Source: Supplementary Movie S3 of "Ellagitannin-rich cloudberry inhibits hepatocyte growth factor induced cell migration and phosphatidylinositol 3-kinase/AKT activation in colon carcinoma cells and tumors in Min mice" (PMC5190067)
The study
The authors test how an ellagitannin-rich cloudberry extract affects the motility of two human colon adenocarcinoma lines, HT29 and HCA7, and the signalling behind it, with and without hepatocyte growth factor (HGF).

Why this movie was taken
It belongs to the cell scattering assay. HT29 cells were grown as colonies on fibronectin-coated dishes for 48-72 h, given 5 µL/mL cloudberry extract, then 40 ng/mL HGF 30 min later. Single panel, phase contrast, 20X objective, no fluorescent marker. Methods give one image every 5 min for 16 h; the file has 154 frames, so the span shown is uncertain. No clock or scale bar is visible in the frames seen.

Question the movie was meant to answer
How do the shape, contacts and spread of the cells and colonies behave over time under this treatment?

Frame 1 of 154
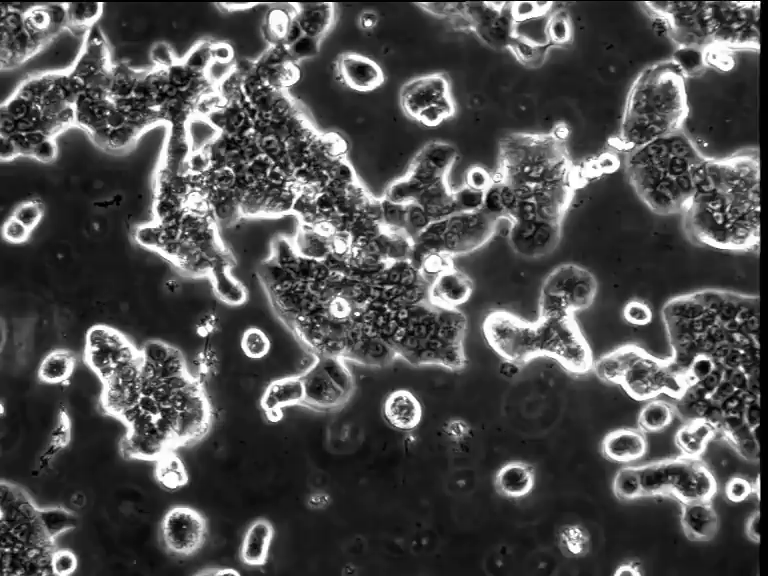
These are probably HT29 colon carcinoma cells, which still grow as an epithelium: neighbours bind through E-cadherin junctions tied to actin, while integrins grip the fibronectin beneath. A colony's shape reflects the balance between this cohesion, cortical tension and the pull of lamellipodia at its free edge. In other epithelial cells, HGF activates the receptor MET, and Ras-ERK, PI3K and Rac signalling then drives spreading, junction loosening and scattering. The experiment asks how cells given ellagitannin-rich extract and then HGF shift that balance.

At the start the cells are mostly cohesive. They form tightly packed islands with many nuclei, some joined by narrow cellular bridges, and few cells stand alone. Adhesion varies between colonies: parts of the large central island and its neighbours end in thin, flat margins, suggesting spread lamellae, whereas other islands and most single cells have strong phase halos, meaning they are thick and rounded with little spreading. The concave borders between protruding corners suggest edges under tension. Very bright round cells on and beside the islands could be mitotic, dying or loosely attached; one frame cannot tell. Nor can it show whether the irregular outlines and isolated cells reflect early motility or simply how the colonies grew, so this is the baseline for judging scattering.

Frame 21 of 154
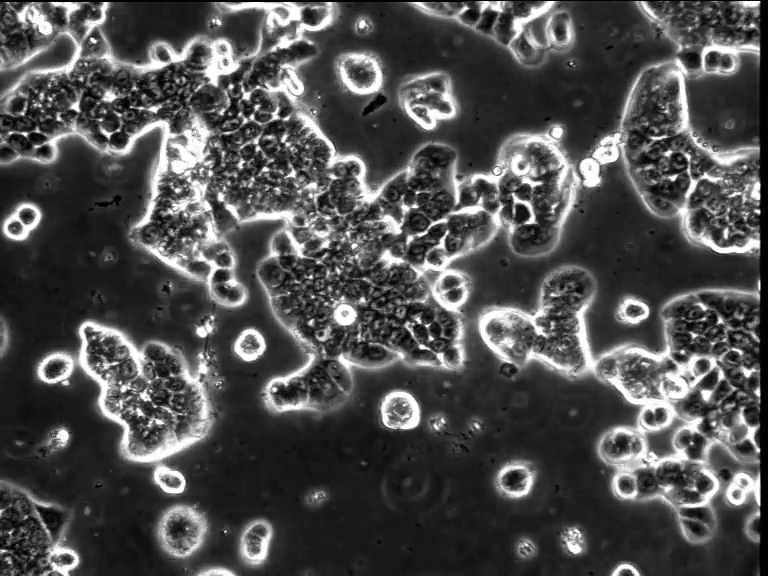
The cells are changing their grip on one another before they move apart. Within several islands, individual cells become thicker and more distinct, and bright seams or gaps open between them. This begins where the central island joins the lobe beside it, then appears near that island's lower free corner and finally in the neighbouring islet. Actomyosin contraction pulling on weakened cadherin junctions could produce this, and HGF signalling through MET is a plausible trigger. Phase contrast cannot distinguish true separation from halos between taller cells, or fluid-filled spaces.

Island edges do not yet answer with broad lamellipodia. Most outlines hold, the islet's square end rounds up, and the small tail below the central island draws into its lobe, suggesting local tension outweighs spreading. Isolated cells stay rounded and almost stationary, so scattering has not begun. The bright round cell on the central island persists throughout, making an ordinary brief mitosis less likely. Without controls, neither HGF nor extract can be assigned as the cause.

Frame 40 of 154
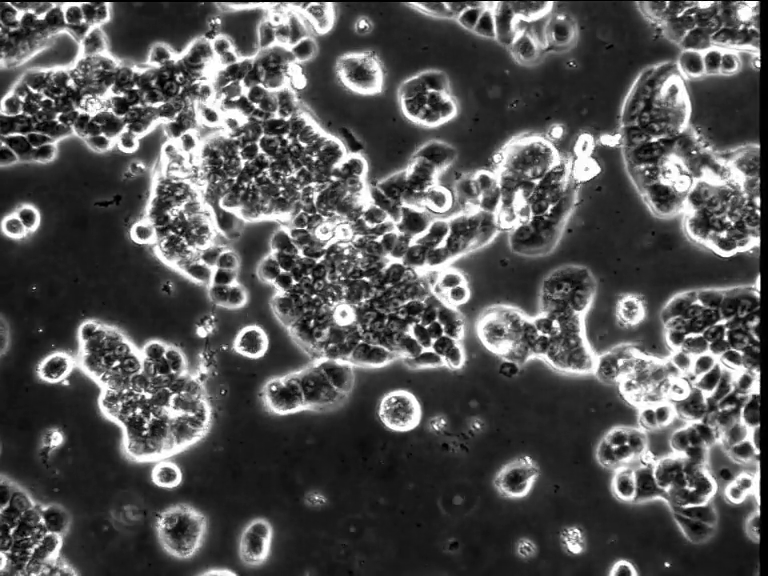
The islands are loosening from within without dispersing. Individual cells now bulge along formerly smooth margins, giving scalloped borders to the upper-left colony, the left flank of the central island and the colony at the lower left corner. The lobe left of the central island loses its pointed corner, where one round cell now protrudes. Cortical actomyosin is probably pulling each cell toward its own rounded shape as junctional tension weakens or the edge's grip on fibronectin slackens, and HGF could drive this. The islands keep roughly the same footprint, growing only a few per cent, and their cells stay in contact.

Some cells round up brightly, but no clear cleavage is seen. In the central island a second cell rounds up around frame 37 beside one that was already round, so this pair is probably two neighbours rather than two daughters. The round body in the tall island at the right curls into a two-lobed shape by frame 40, which could be a division, a fold or overlapping cells.

Migration is minimal. A few isolated cells become angular or extend short points but barely move, while the small C-shaped cluster closes into a compact group. The two-lobed islet also comes into contact with the colony beyond it by about frame 40, so cohesion still joins groups while the cells within them become more distinct.

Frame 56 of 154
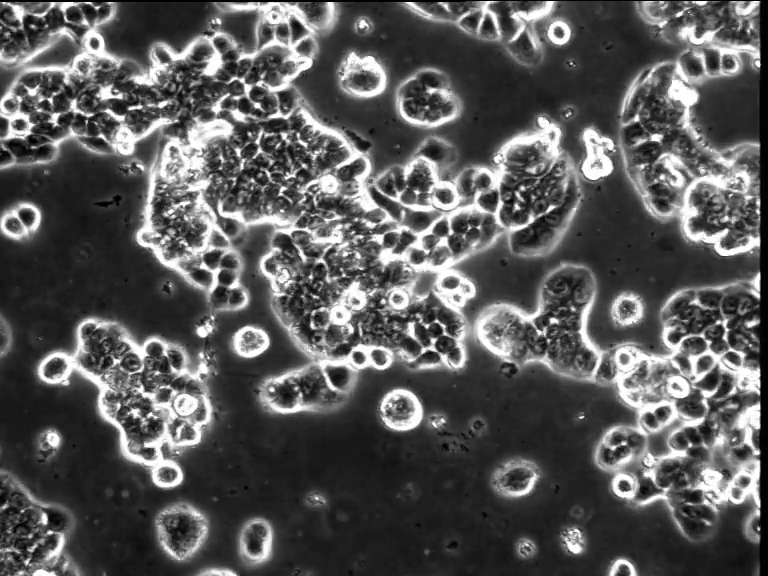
The colonies are reshaping by changing thickness, rounding up cells at their edges and joining their neighbours, but they are not dispersing. Raised lobes on two islands flatten, exposing the cells beneath. One, on the rounded island attached to the central colony, shrinks gradually; the other, on the tall crescent-shaped island, keeps its arch until frame 51 and loses it by 53. These were probably folds or fluid-filled blisters in the sheet that relaxed or emptied. Refractile material remains at their edges, perhaps extruded cells.

The lower-left colony holds a smooth lower margin until frame 53, then draws back within a frame and is scalloped with small gaps by 56. Contraction outpacing fibronectin adhesion would explain this, but a cell beside the gap was already becoming sharply outlined. Cells entering mitosis also dismantle their focal adhesions (PMC9106588), so rounding for division is an alternative.

Other cells round up too. At the top, a flat cell becomes round between frames 51 and 52 and so stands clear of its colony without migrating away, and two neighbouring cells round up at the central colony's lower margin by 51. They may be entering mitosis, though neither site shows cleavage yet. The doublet beside the central island becomes three cells by frame 53, probably a division. The two-lobed islet now shares a continuous border with the colony beyond it, and most isolated cells still barely move.

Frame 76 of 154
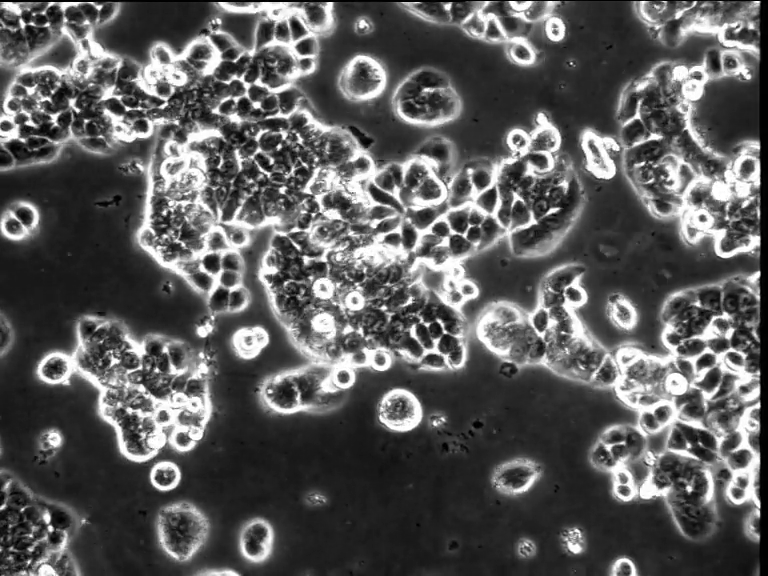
Cell division now explains part of the colonies' edge remodelling, as cells let go of the fibronectin, round up, split and flatten again. The round cell at the top cleaves at frame 62. At the lower-left colony's tip, a cell round since about frame 58 cleaves at 63–64, and its daughters are back in the margin by 70. In the central colony's base, one of several bright round cells cleaves at 67–69 and its daughters flatten by 75.

Other edges lose single cells to rounding without yet showing cleavage. In the two-lobed islet's broad upper lobe, one cell becomes sharply outlined at frames 69–70 and is round by 71, leaving a thin pointed strip; it stays attached through 76. Cells on the adjacent rounded island's upper part round up separately, around frames 60 and 72. Mitotic entry fits this one-cell-at-a-time pattern, since focal adhesions are dismantled before rounding (PMC9106588), but adhesions giving way under actomyosin tension are not excluded. Bright seams also open between cells in the bridge to the central colony, consistent with weaker cadherin contacts.

Cohesion still wins elsewhere: two small islets at the top smooth their outlines, and one flattens and widens slightly. The isolated body beside the central colony gradually resolves into lobes, more like a small compact group loosening than one cell dividing. A lone cell near the two-lobed islet becomes spindle-shaped but hardly travels; true scattering remains minimal.

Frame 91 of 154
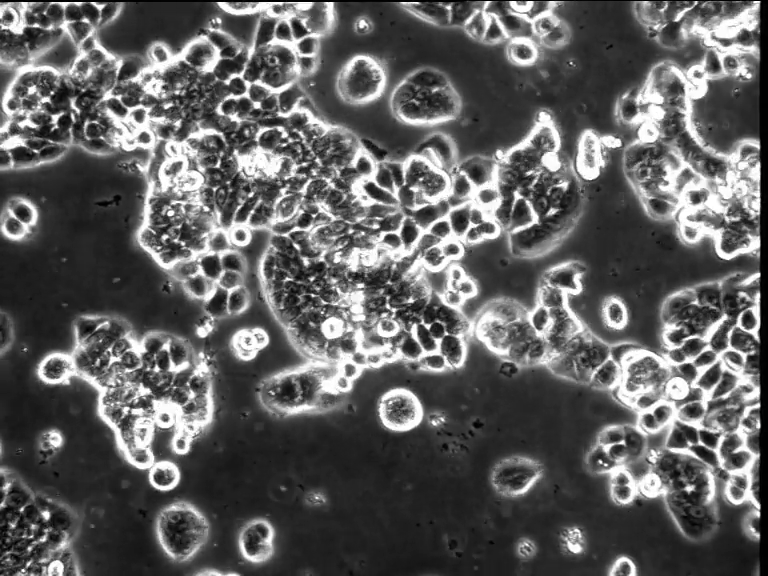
The cells that rounded up at the colony edges now divide and settle back, so much of the apparent loosening is a reversible step of mitosis. The round cell on the two-lobed islet splits at frames 81–82, and the edge is smooth again by about 90. On the rounded island, a cell elongates and breaks into smaller bodies at 81–84, probably a division, and the tip becomes one tapered outline by 88. In the central colony's base a cell round since the low 60s cleaves at 78–79, and another at its lower margin cleaves at 80. A round cell on the lower-left colony splits around 83, beside the cleft that now leaves two prongs there.

The tall crescent's outer flank gives way cell by cell: two neighbours round up between frames 80 and 88, and the upper one splits at 90. In the central colony's upper part, a cell rounds up by 83, shows a bar across its middle at 85, probably the metaphase plate, and becomes two bright bodies by 87. A cell in the nearby notch stays round and undivided through 91.

Neighbouring groups meanwhile join. At the lower right, small groups that were separate at the start now form a largely continuous sheet of polygonal cells. The spindle-shaped lone cell has shortened to an oval, so its polarity was not sustained, and isolated cells still barely travel.

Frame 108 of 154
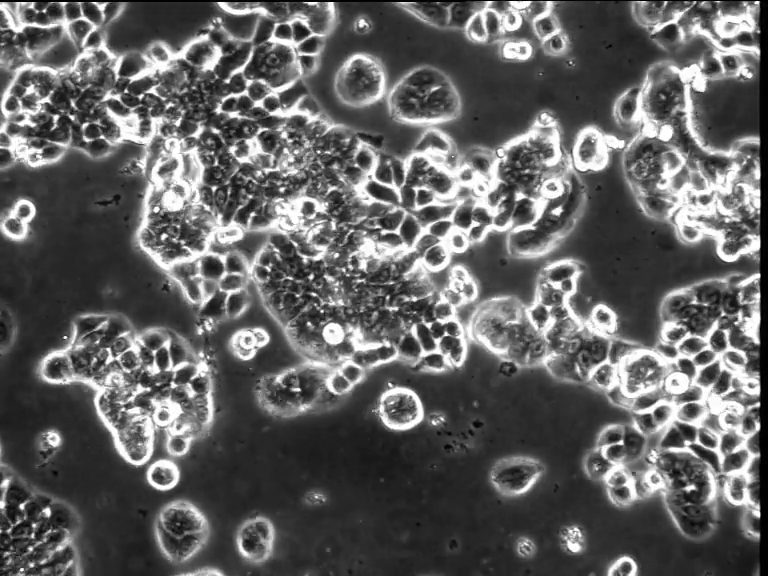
A cluster of divisions passes through the colonies, and daughters from earlier ones spread back into the sheet, so contact loss is often reversible. In the central colony's base, the cell nearer the free corner cleaves by frame 97 and its pair flattens by 102, a typical mitosis, while its bright neighbour stays round. The notch cell cleaves at 101, two cells in the central colony's upper part become pairs at 101–104, and the round cells at the top and on the crescent's flank split around 106.

Respreading restores edges. The upper central pair fades into flat cells by frames 96–100 as its daughters regain their grip. The crescent's first pair has respread by 99, giving that flank a more continuous outline.

Groups also draw together. At the lower-left colony, the attached round cell is drawn into a smooth tip by frames 97–99, probably by renewed cadherin adhesion and contraction. The cells of the left lobe come up against the central colony at about frames 103–108, closing the strip of bare substrate between them. One lone oval cell shifts by about half its width and touches the two-lobed islet by 108; this short approach ends in contact with a group, and the other single cells hardly move, so scattering remains minimal.

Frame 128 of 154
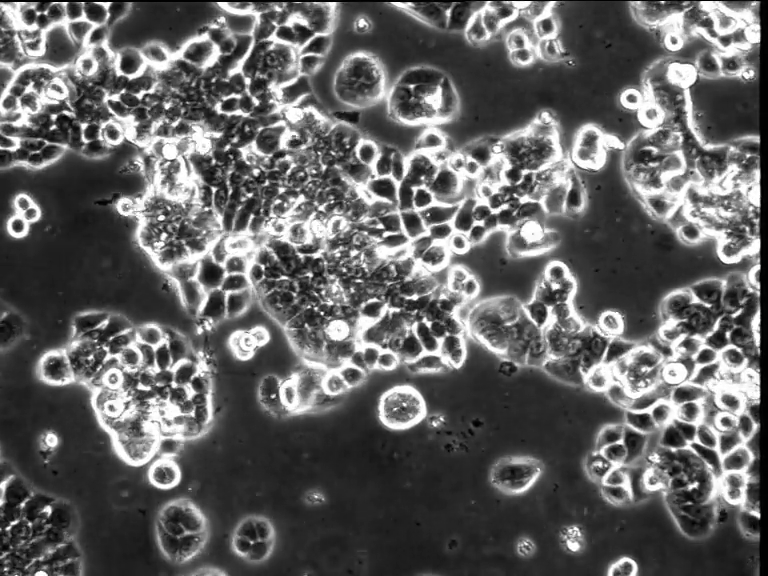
Cells keep rounding up at the colony edges and dividing, while neighbouring groups close on one another. In the tail lobe below the central colony, a cell rounds up by frame 114 and cleaves at 121–122; a curved bright edge remains around the site, probably raised cells. One of the two round cells at the far left splits at about frame 110, and the pair at the top separates into two cells that stay side by side.

Other edges round up without a visible cleavage. The rounded island's thin, smooth lower flank parts from about frame 115, and by 122 a bright cell has rounded up on the remnant, where it stays through 128. On the crescent's flank, a flat outer cell rounds by 122 and its neighbour by 125. Mitotic entry or adhesions giving way under tension could explain these. The lower-left colony's tip also rounds up, yet its two prongs close into one straighter margin.

The left lobe now abuts the central body, and the lone oval cell stays attached to the two-lobed islet. In two compact bodies on the bare area near the bottom, borders between individual cells become visible, so these were small clusters that are now loosening internally. The bright cell in the central colony's base remains round far longer than its dividing neighbours, so mitotic arrest, death or loose attachment is likelier than normal mitosis. Released cells stay nearby.

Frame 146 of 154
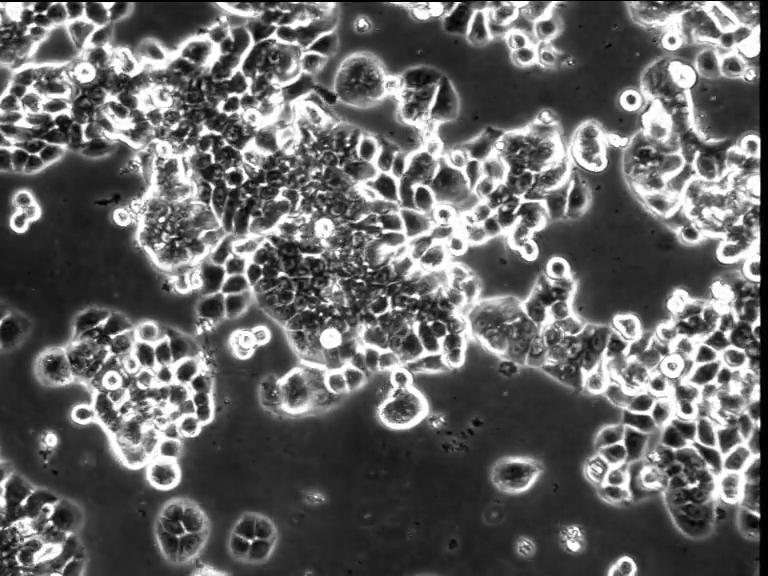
The colonies keep exchanging edge cells through division, but contraction and re-adhesion still hold them as groups. On the rounded island's lower flank, the bright round cell cleaves at frames 130–131 and the last flat remnant rounds up by 132, leaving a short chain of attached round cells; the flank is lost to rounding and division, while cell contacts persist. At the lower margin beside the left lobe, a flat cell rounds up around frame 134, stays round through 140 and is paired by 146, probably a mitosis that first loosens its grip on fibronectin. In the upper-left colony, another round cell has become a pair by 134.

On the crescent's flank, the inner of two round cells breaks into several bright bodies at 141–142, probably dividing, and these draw back against the colony by 146, while the outer one stays round.

Groups continue to connect. The compact islet below the central colony bulges by 137, pushes out a round cell on a narrow neck by 140, and that cell touches the central colony by about 143; division at the surface or extrusion would both fit. Round cells that emerge at the margin of one top islet come to bridge it to the other top islet and to the central colony. The curved bright edge in the tail lobe softens, as raised cells spreading would explain. The base cell stays round, and single cells still hardly migrate.

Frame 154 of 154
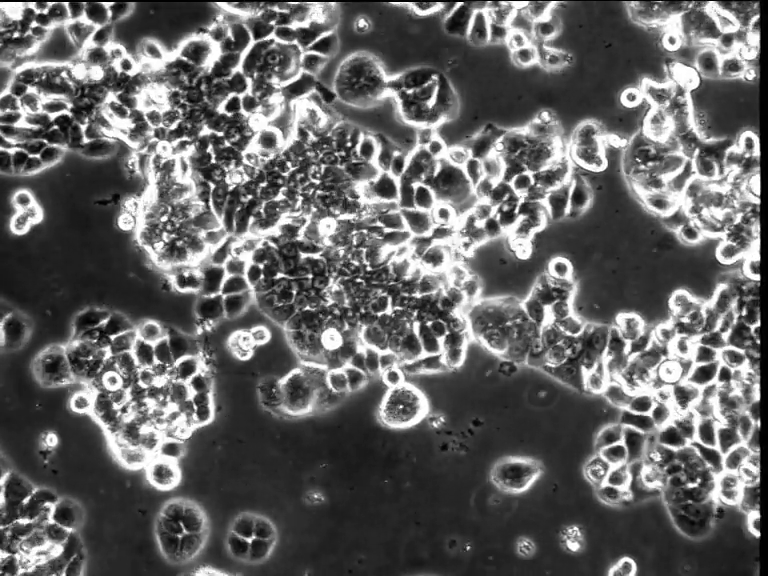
The colonies end the movie still turning over their edges, with daughter cells reattaching rather than leaving. The pair beside the left lobe spreads between its neighbours from about frame 149, supporting the earlier reading of mitosis, in which daughters regain their grip on fibronectin and junctions. A round cell in the upper-left colony appears paired by 154, probably another division. At the lower-left colony's right margin, a round cell elongates at frame 148 and is two bodies at 149 that are drawn back toward the margin by 154; division is likelier than death with blebbing.

Cohesion also draws separate groups together. The bead-like cell between the two top islets gives way to a smooth neck, and the compact islet stays linked to the central colony through one round cell. By contrast, the crescent's thin upper tip retracts at about frames 150–151 without a cell first rounding there, so an adhesion failure is plausible.

The base cell stays round and lone cells hardly move. The colonies finish covering about a fifth more of the dish than at the start, so the lasting outcome is internal loosening, slow expansion and joining, with little scattering. The paper's movie of HT29 cells given HGF alone looks different: cells elongate, trail thin fibres and leave their colonies. Extract restraining HGF would fit that contrast, but two single fields with different starting colonies cannot prove it.

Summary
Epithelial colonies hold their shape by balancing cadherin cohesion and fibronectin grip against actomyosin tension, a balance that HGF shifts toward scattering in other epithelia. Times assume one frame every 5 min. These cells, probably HT29, began as smooth, compact islands. By frames 21–40 (about 1.7–3.3 h), individual cells bulged and bright seams opened between them, consistent with weakened junctions or higher cortical tension. Raised lobes flattened around frames 51–56 (about 4.3 h). From about frame 52 onward, many edge and interior cells rounded up, stayed round for roughly 35–80 min, cleaved and flattened back, for example at frames 62–69, 78–90, 97–106 and 121–131 (about 5 to 11 h). Much of the apparent edge failure was therefore single cells rounding for division, although a few abrupt retractions, as at frames 53–54 and 150–151, may be adhesions giving way. Meanwhile groups joined: the islets at the lower right fused, the left lobe met the central body (about frames 103–108) and the two top islets were linked by frame 154 (about 12.8 h). The area covered rose by about a fifth. The colonies loosened internally while dividing, expanding slowly and coalescing.

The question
The movie partly answers the question. It clearly shows cells becoming individually outlined and rounder or more angular while most remain in contact (frames 1, 40, 154). Edge cells round up, divide and reattach (frames 71, 82, 90), and neighbouring groups merge (frames 108, 154). Sustained elongation and migration of single cells are almost absent, so there is loosening without overt scattering. The paper's HGF-only movie of what are probably the same cells gives a useful contrast: by frame 60 some cells are spindle-shaped, and by frame 100 many have left their colonies trailing thin fibres. That fits extract restraining HGF-driven scattering and makes simple unresponsiveness of HT29 less likely; other work also reports that HT29 colonies scatter with HGF (PMC4059965). It is not proof, because each condition is one field, the starting colonies differ, no untreated or extract-only scattering movie is listed, and the identities rest on file order and cell appearance. Phase contrast shows neither junction proteins nor signalling.

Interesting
1. Two isolated bodies near the bottom look like smooth domes at frame 1 and like lobed rosettes at frame 154. Their borders appear gradually, mainly over frames 90–130, and each spreads by more than a third without an obvious bright round cell, so compact clusters decompacting is likelier than a burst of divisions. Nuclear and membrane labels would test this, and E-cadherin imaging with myosin inhibition would test the mechanism.

2. A bright round cell in the central colony's base appears in every frame shown, about 12.8 h, while several neighbours rounded, divided and respread within an hour or two. Mitotic arrest, death or loose attachment are possible. I am fairly sure it is one cell, but unsure of its state. Live DNA dye, phospho-histone H3 and caspase staining would separate these.

3. Raised lobes flatten, one between frames 51 and 53. They could be fluid-filled domes reflecting ion transport, or folds of the sheet. I have low confidence in either. Confocal height imaging with ouabain could distinguish them.

